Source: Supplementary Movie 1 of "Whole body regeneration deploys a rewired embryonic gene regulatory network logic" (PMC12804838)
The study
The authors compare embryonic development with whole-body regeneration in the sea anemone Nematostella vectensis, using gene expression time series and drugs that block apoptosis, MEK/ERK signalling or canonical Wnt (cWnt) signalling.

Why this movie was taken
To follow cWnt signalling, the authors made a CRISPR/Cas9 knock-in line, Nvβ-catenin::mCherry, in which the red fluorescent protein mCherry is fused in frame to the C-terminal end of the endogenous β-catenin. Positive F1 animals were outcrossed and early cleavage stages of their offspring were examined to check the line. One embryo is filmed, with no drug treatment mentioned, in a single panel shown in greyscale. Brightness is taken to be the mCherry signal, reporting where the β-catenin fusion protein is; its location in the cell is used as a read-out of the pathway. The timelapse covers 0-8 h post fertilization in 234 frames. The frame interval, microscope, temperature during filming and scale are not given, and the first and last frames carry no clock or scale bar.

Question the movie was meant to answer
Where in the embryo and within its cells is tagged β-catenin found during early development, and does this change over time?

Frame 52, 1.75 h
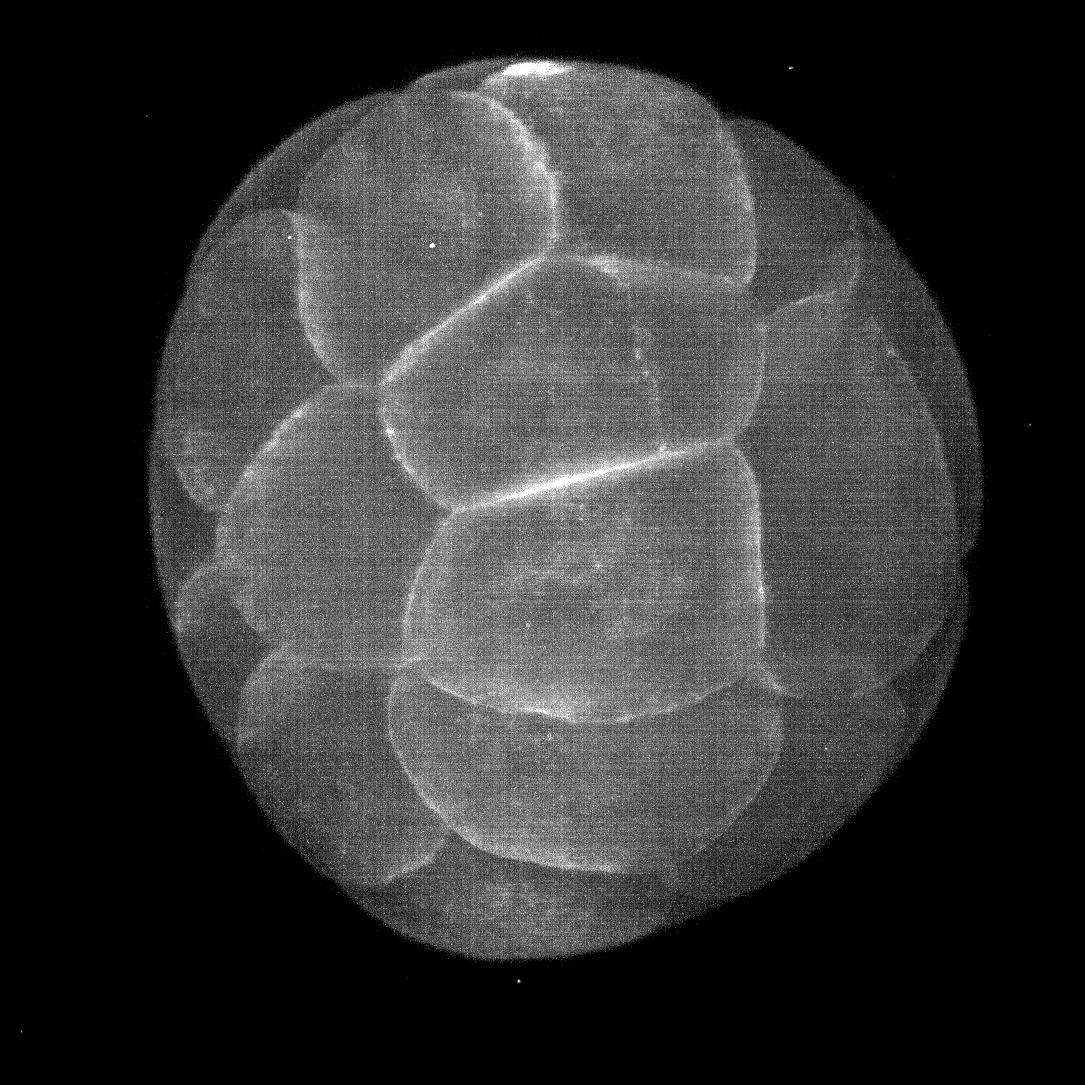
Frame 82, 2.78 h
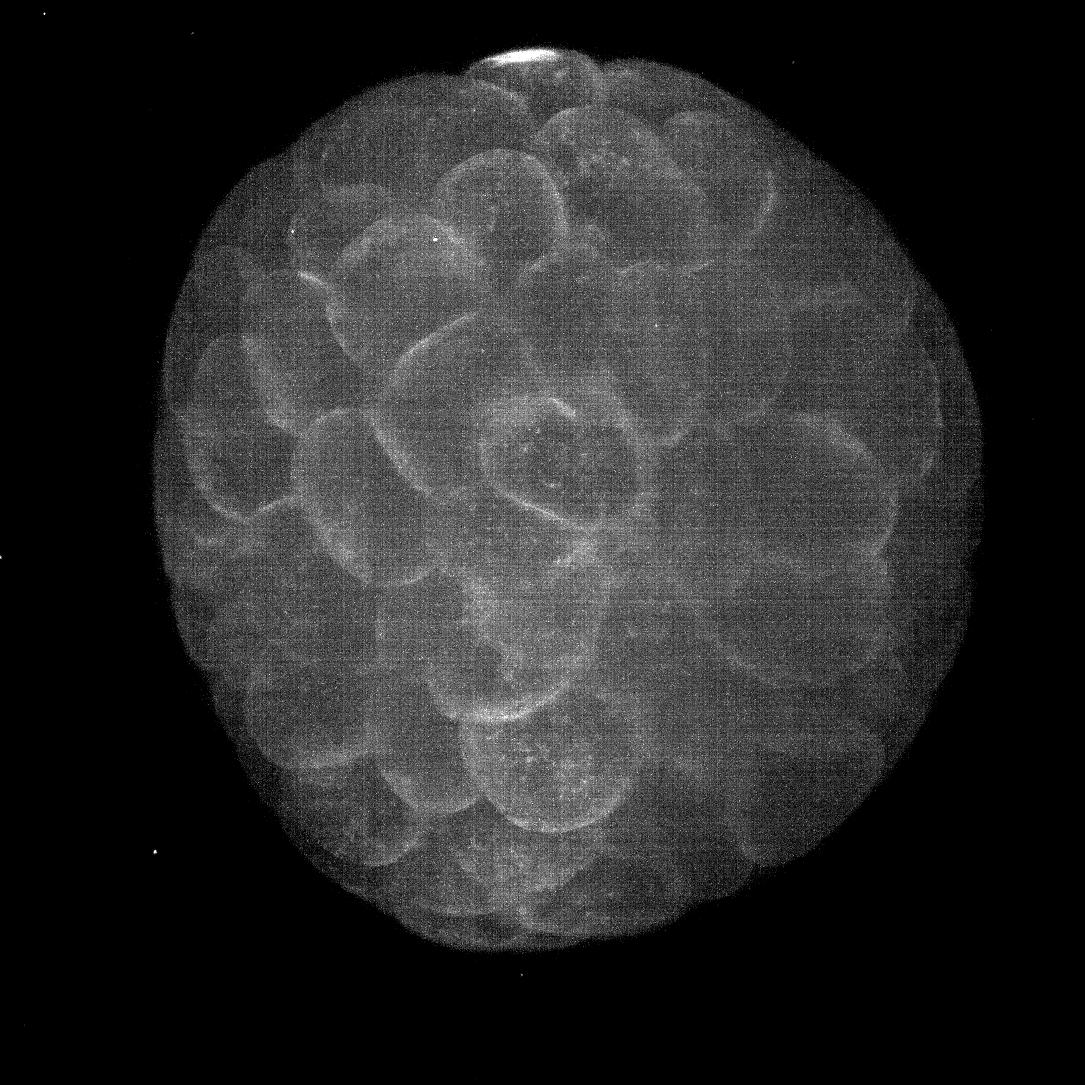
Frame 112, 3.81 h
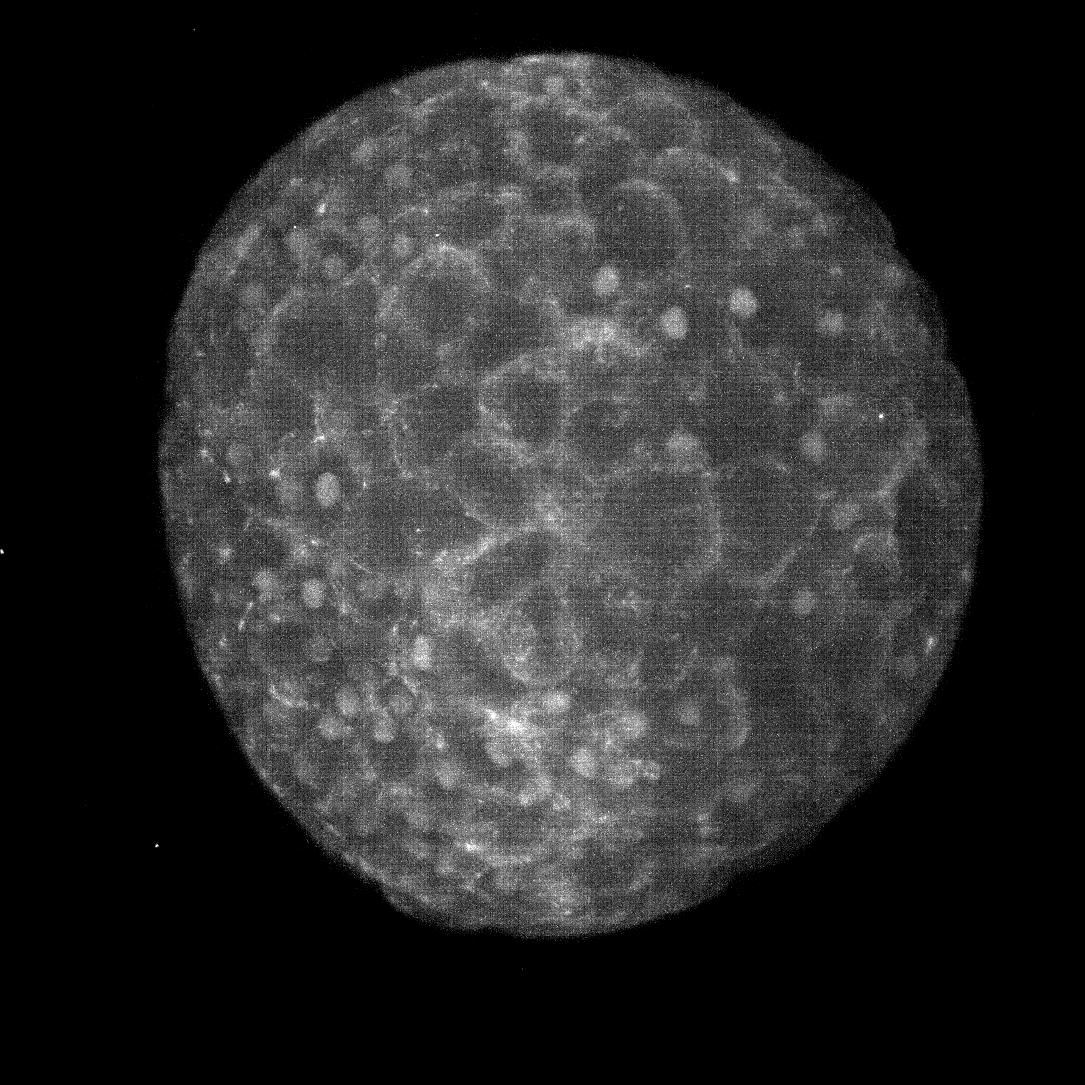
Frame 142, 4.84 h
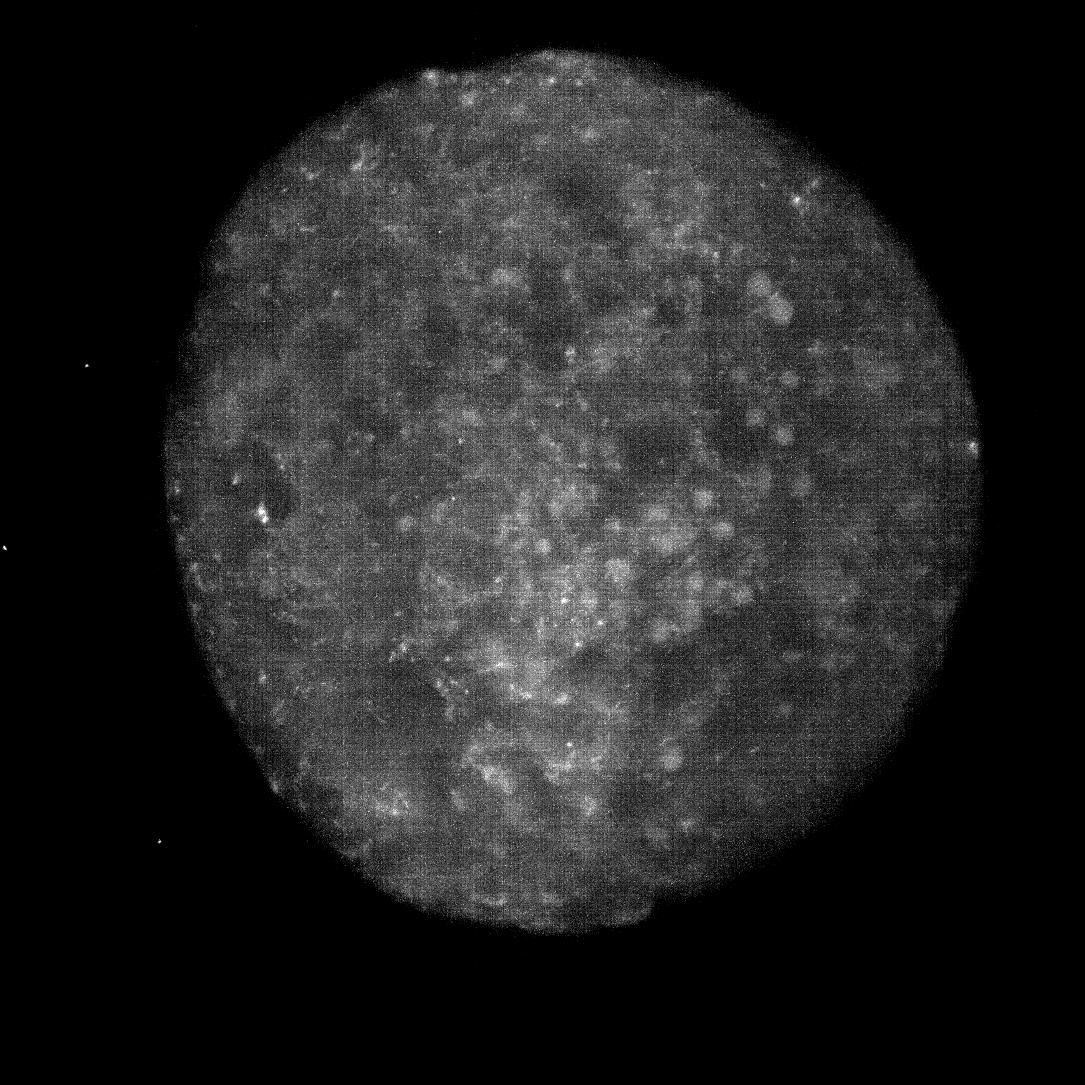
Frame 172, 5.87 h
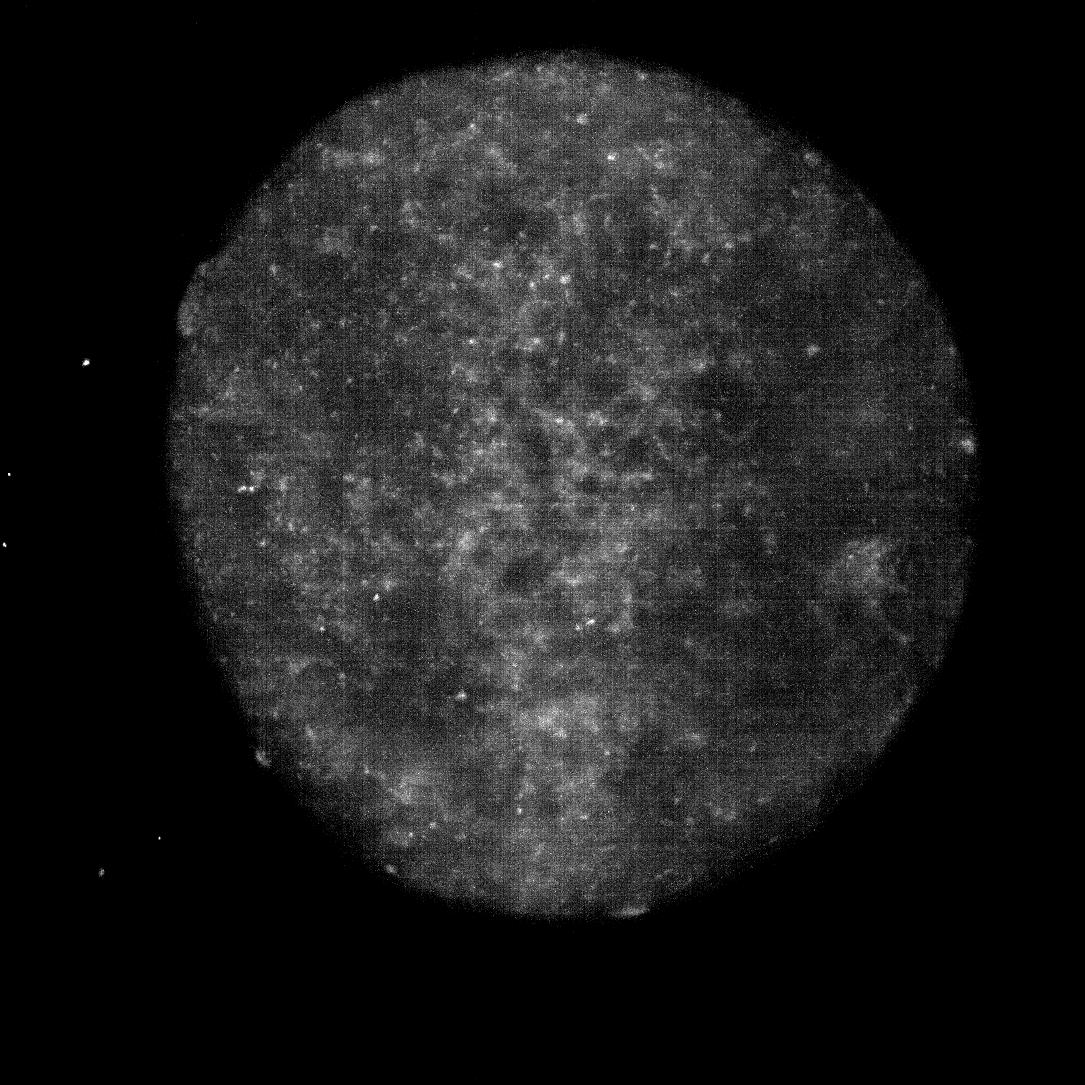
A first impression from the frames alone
A small group of cells runs late and keeps large, bright β-catenin nuclei, apparently across two cycles. Seen: three conspicuous nuclei remain in this patch at 3.81-3.88 h, when neighbours have rounded and lost theirs. One still sits in the same place at 4.09 h, and a nucleus is near that spot as early as 3.64 h. At 4.33 h, when nearly all other cells have reloaded, the patch is dark and without nuclei, as if these cells were dividing late. At 4.77-5.01 h a pair of nuclei, larger than those nearby, persists there. The notes describe waves across flanks but not a delayed local group. Inference: this may be a slow lineage that is out of phase and went through one fewer division, so its nuclei stay large and load more β-catenin. Such cells could be an early source of asynchrony, or one abnormal lineage carrying a ploidy or cytokinesis error from the irregular early cleavages.

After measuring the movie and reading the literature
One cell of many divides late in cleavage
In one cleaving sea anemone embryo, one of 69 tracked cells kept its β-catenin-filled nucleus about 20 minutes longer than most, divided late, and gave two daughter nuclei, so a nearly synchronous embryo briefly held a pair of cells out of step.

The cause of this delay cannot be tested here: there is one embryo, one flat view, no DNA marker and no other movie. What follows concerns one cell among 69 tracked on the visible interior.

In early cleavage β-catenin::mCherry fills each nucleus during interphase and disperses at division, so nuclei appearing and vanishing give a rough clock for each cell. The first reader thought a small group ran late over two cycles.

The pixels support one late cell. Its nucleus appears at frame 104, dim at first as if rising from depth, and can be followed without a gap to frame 122. After removing duplicate tracks, the other nuclei end at a median of frame 111 and at latest 118; the late nucleus lasts 19 frames, about 39 minutes, against a median of 10 and a next longest of 16. It stays last and longest at two stricter cut-offs. At a looser one, another track ends later and two last longer, and I have not checked those by eye. Correcting for position and onset leaves a nine-frame delay, z 5.1. The two nuclei grouped with it end at about 115 and 116.

The patch is then nucleus-free for about nine frames, much as in four traced positions elsewhere, and two nuclei appear in it at frame 131, forming the pair at 4.7-5.0 h. The cell divided, about half a cycle late. A skipped division is not shown.

Size is the best evidence for something unusual. The late nucleus is the largest of 69, and none of 81 nuclei of the daughters' cycle reaches the larger daughter's radius. However, 13 of 81 reach the smaller daughter's, and at frame 109 the late nucleus lies within its neighbours' range. Longer growth, a larger cell or a doubled genome would all fit; the mother nucleus could not be identified. Evidence on β-catenin loading is mixed: contrast ranks second of 69, absolute signal 18th of 65.

The source paper uses the movie only to show nuclearization; its other images of the line that I opened are polyps. Cleavage in this species is already described as random, asymmetric and non-synchronous, and another β-catenin knock-in study notes desynchronization at about 2000 cells. The late cell is real, and is best read as one measured instance of known irregularity.

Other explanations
1. Doubled nucleus or skipped division (tetraploidy, failed cytokinesis), about 0.12. For: LATE radius is 1.17 times the band median (1.6 times volume if spherical); daughters average 1.22 times their cycle's band median (1.8 times volume); 0 of 81 nuclei of that cycle reach the larger daughter's 12.3 px. Against: nuclei grow with age in the traces; at frame 109 LATE is within its neighbours' range; 13 of 81 reach the smaller daughter's 10.6 px; its cleared area is like neighbours' by eye. Untested: no clear mother nucleus in frames 84-103 and no DNA marker.

2. A larger or yolkier cell after unequal cleavage, about 0.10. For: eccentric nucleus, dim and diffuse at first, as if rising from depth. Against: similar cleared area by eye; depth alters apparent onset more easily than a late loss followed by two nuclei. Volume is not measurable.

3. β-catenin-rich or fate-specific lineage, about 0.04. For: contrast second of 69 and one daughter at 2.56. Against: absolute signal 18th of 65, the other daughter ordinary at 1.81, no fate marker.

4. Different nuclei at the same spot, about 0.01: excluded for frames 104-122 by the track.

5. Display, illumination or bleaching artefact, about 0.01: neighbours in the same band vanish on time and cut-offs 1.4-1.6 agree.

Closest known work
Nearest: PMC4476184 (passages opened). Nematostella early cleavages are random, asymmetric and non-synchronous, unique to each embryo. Same phenomenon; what is left as new is one late cell measured against 69 nuclei, with its two daughters followed.

PMC11903683 (passages opened): live sfGFP-β-catenin; nuclear signal every cycle until shortly after desynchronization at about 2000 cells. Same kind of reporter; no late individual cell in the passages read.

PMC4264334 (passages opened): live actin and tubulin imaging; cites highly synchronous division at about 32-64 cells.

PMC10978805 (passages opened): review of cleavage passing from synchronous to meta-synchronous to asynchronous, linked to cell size and nucleus-to-cytoplasm ratio.

PMC3131289 (abstract only): early asynchronous, unequal cleavage in medaka.

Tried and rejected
Calling (673,329) LATE's sister: the earlier visible mother nucleus belongs to the neighbouring left cell, so sister and mother are unknown.

A second late outlier at (449,648): a diffuse blob, not a nucleus.

Upper-left limb spots as further late cells: persist to 124-128, but tracks jump up to 11 px and radii are 5-7 px; undecided.

'Ordinary brightness': withdrawn as a flat claim, since contrast is second of 69 while absolute signal is 18th of 65.

Daughters' nuclear phases (19 and 26 frames) as clearly abnormal: long but not unique, 6 of 81 reach 19 and 4 of 81 reach 26; those long tracks were not checked by eye.

The daughters' next division: signal fades gradually over about frames 149-158, no clear division seen.

